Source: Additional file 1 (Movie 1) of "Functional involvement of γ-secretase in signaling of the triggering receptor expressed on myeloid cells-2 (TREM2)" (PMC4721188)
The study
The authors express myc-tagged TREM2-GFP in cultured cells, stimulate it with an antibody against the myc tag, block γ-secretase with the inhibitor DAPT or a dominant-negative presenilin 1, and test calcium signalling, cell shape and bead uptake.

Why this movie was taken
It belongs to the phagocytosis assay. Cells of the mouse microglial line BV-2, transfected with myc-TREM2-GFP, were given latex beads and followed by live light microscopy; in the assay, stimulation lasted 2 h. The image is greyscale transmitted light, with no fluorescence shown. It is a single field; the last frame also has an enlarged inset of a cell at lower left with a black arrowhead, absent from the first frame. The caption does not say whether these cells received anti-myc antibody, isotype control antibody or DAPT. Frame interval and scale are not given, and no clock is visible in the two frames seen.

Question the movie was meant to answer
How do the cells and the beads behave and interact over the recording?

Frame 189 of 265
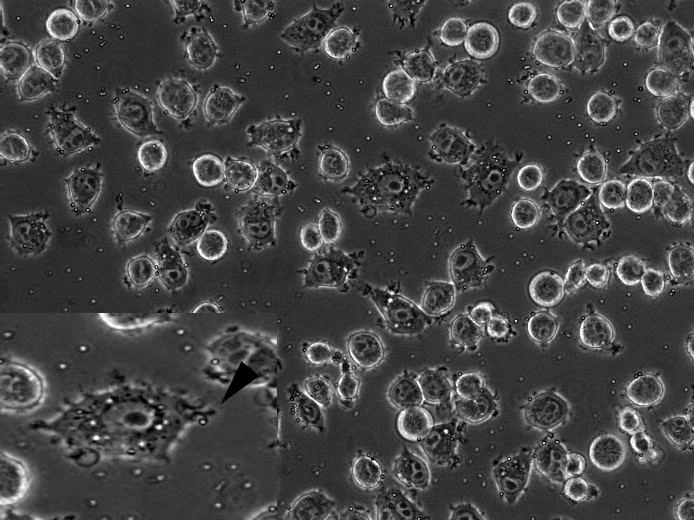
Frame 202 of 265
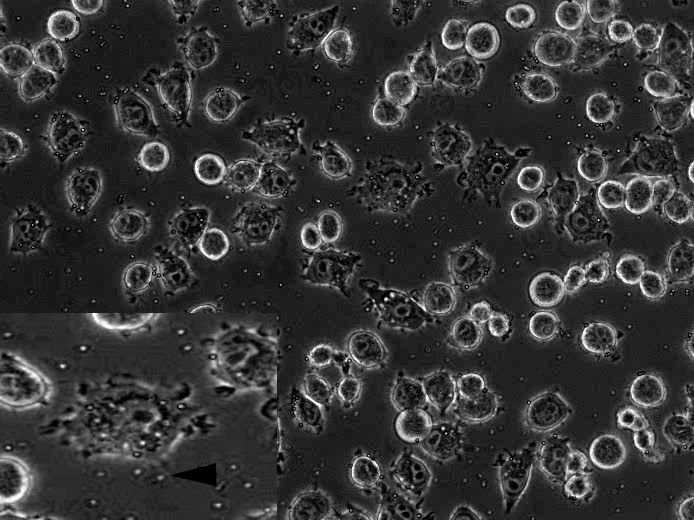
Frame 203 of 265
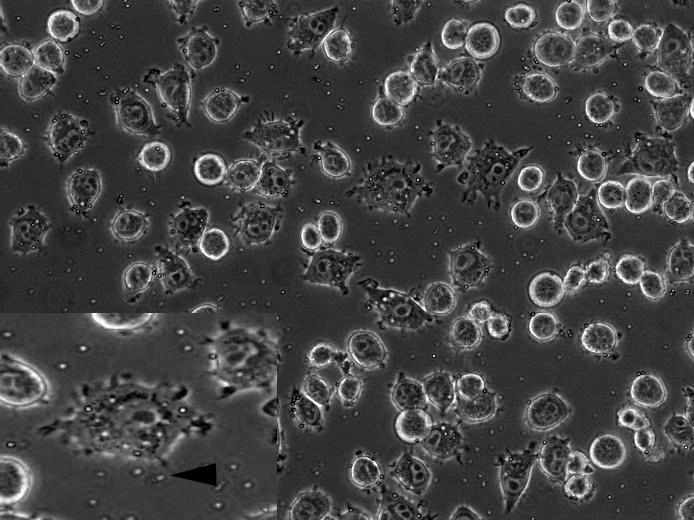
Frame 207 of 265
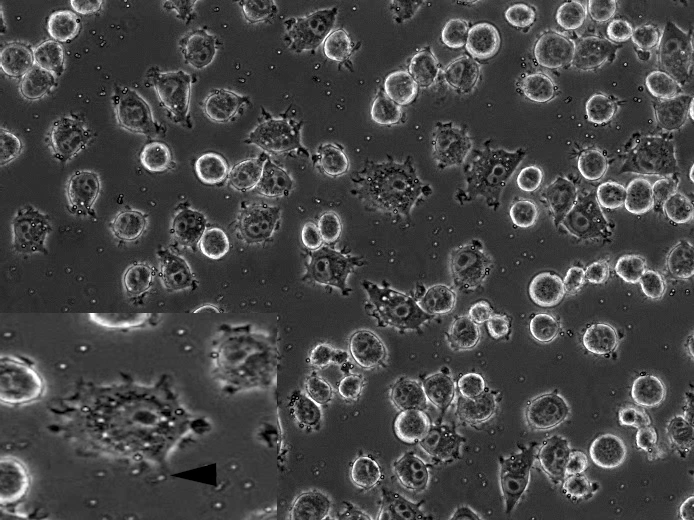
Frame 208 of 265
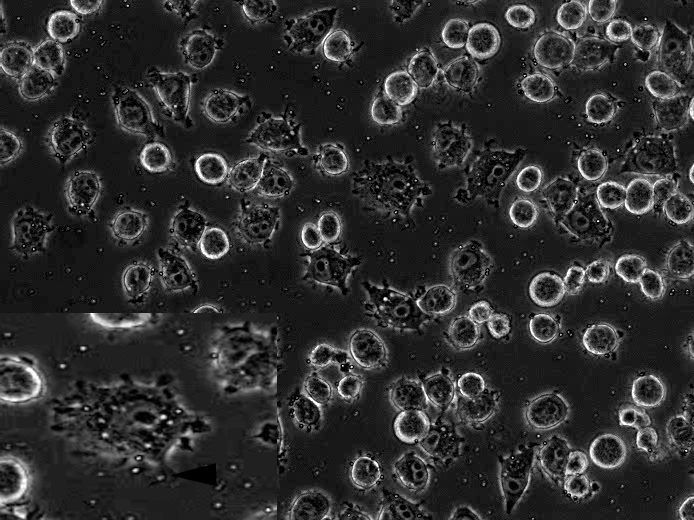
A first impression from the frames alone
Beads are caught and then released, including by a cell that also makes successful captures. One cell sweeps a settled bead to its edge and releases it by 188. The magnified cell lets a margin-held bead slip out from about 247 even while ruffles work nearby. A single end-point image would miss these failures. Uptake rate may therefore depend on release as much as on contact, and a TREM2 or γ-secretase effect could act at either step.

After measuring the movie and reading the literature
One microglial cell drops a bead it lifted
In this film one microglial cell appears to lift a latex bead off the dish, hold it at its edge for about twenty frames and then leave it on the dish, so touching and lifting a bead did not here lead to swallowing it.

What could not be tested comes first. There is one movie, its treatment is not stated, and no control film exists. Nothing here tests whether TREM2 or gamma-secretase acts on release, or whether release limits uptake. A field-wide release count failed, and my estimate of how often a stray bead would be nearby failed its control.

What remains is one well-supported event out of the two named, in one cell. A bead lies still on the glass from frame 112. Ruffles nudge it at about 161-165, and at 166 it brightens sharply, as if lifted from the settled plane. It stays in the ruffled corner until 176, cannot be seen at 177, and is at or just off the cell edge until 187. At 188 it stops a few pixels from its start and is dim again. The detector finds it in 24 of 28 frames at positions I seeded by eye. Ruffles touch it again at about 200-206, and a bead is still outside the cell in every frame sampled up to 264.

Free beads do wander in this film, and late in the track the bead makes 10 pixel steps like theirs. A swap with another bead is therefore possible, chiefly at 177. Against it, one bead leaves the source, one fills the landing site, and by eye only one is beside the edge between. I put one bead, lifted and left, at 85%.

The second event is about even. A margin bead seems to move outside the magnified cell's rim at 247, and one is settled clear of it from 257 to the end. The path has two insecure links, and another free bead arrives nearby at 261-264. The claim that a successfully capturing cell also releases beads depends on this event, so it is not established. A bead near the same cell is clear of the edge at 224 and back by 226.

The paper reports only beads per cell at 2 h (Fig. 2). Such a count would not show the first event. Its 0 h still does not match frame 1, so times in minutes are unknown.

The nearest paper I opened, PMC3791455, already reports macrophage contacts with surface-bound bacteria that break before uptake. What is left as new is one latex bead lost after lift-off. Why it was lost, by failed enclosure, weak adhesion or mere pushing, is inference.

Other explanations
1) A different free bead drifted in (the reader's refuter). For: free beads wander and then settle in this film; one drifts in near the second event; 177 is blank. Against, first event: source emptied, landing site filled, one bead per frame by eye. My mobile-bead estimate (0.8-1.4% per frame in a 12 px disc) is too low: the counter found three plainly wandering beads in only 5 of 18 frames and the handled bead in 0 of 4, so the true figure may be 3-5% or more. About 12% for the first event, 45% for the second.
2) The bead was stirred or pushed, never bound. For: 10 px steps at 185 and 187, and the bead is clear of the edge at 182, 184 and 187. Against: it stays within the ruffled corner at 167-176. Compatible with the sighting and would change only the cause; about 40%.
3) Internalised then expelled. For: not visible at 177. Against: always peripheral. About 3%.
4) Focus, brightness or drift artefact. Against: drift at most 0.6 px. Under 2%.

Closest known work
Nearest: PMC3791455 (passages opened), macrophages lifting surface-bound E. coli by filopodium hook and lamellipodium shovel. Of 25 contacts followed, 3 newly formed ones broke within 4 minutes, and one class is 'broke before lamellipodia uptake'. Same: a phagocyte works on a surface-settled particle and contact can end without uptake. Different: bacteria bound through FimH-CD48, J774 cells, and in the passages read no lost particle was lifted and carried first. What is left as new: one example with a latex bead and a BV-2 cell in which loss follows lift-off.
PMC9862770 (passages opened): saturated macrophages keep beads attached without uptake for over 30 min; no release.
PMC3305454 (passages opened): contact-to-engulfment timing for Candida; the stage analysis the reader proposes is established.
PMC9589029 (passages opened): live video of fungal uptake; my search words found no release of bound particles.
PMC10937934 (passages opened): fibroblasts take up fewer latex beads than microdiamonds; no caught-and-released bead in the passages read.
PMC3430864 (search abstract only): expulsion of Candida after full uptake, a different process.

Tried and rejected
A field-wide census of releases was tried three ways and rejected: it split single beads into repeated episodes, and most of its 23 candidates were wandering or already settled beads. The landing rate from it (0.06% per frame within 10 px) is withdrawn as unvalidated. The mobile-bead density failed its positive control (5 of 18 frames for known wanderers, 0 of 4 for the handled bead) and is kept only as a lower bound. A masked search for other beads beside the cell returned nothing even for the known bead, so it is not counted; without the mask it also picks up ruffles and cannot prove that only one bead is present. The first automatic track missed the bead in 6 of 13 listed frames, at least partly from badly placed seeds; it was redone in a check. Template matching of the inset was weak (0.33-0.37). A frame interval of about 27 s was dropped because frame 1 does not match the 0 h still.

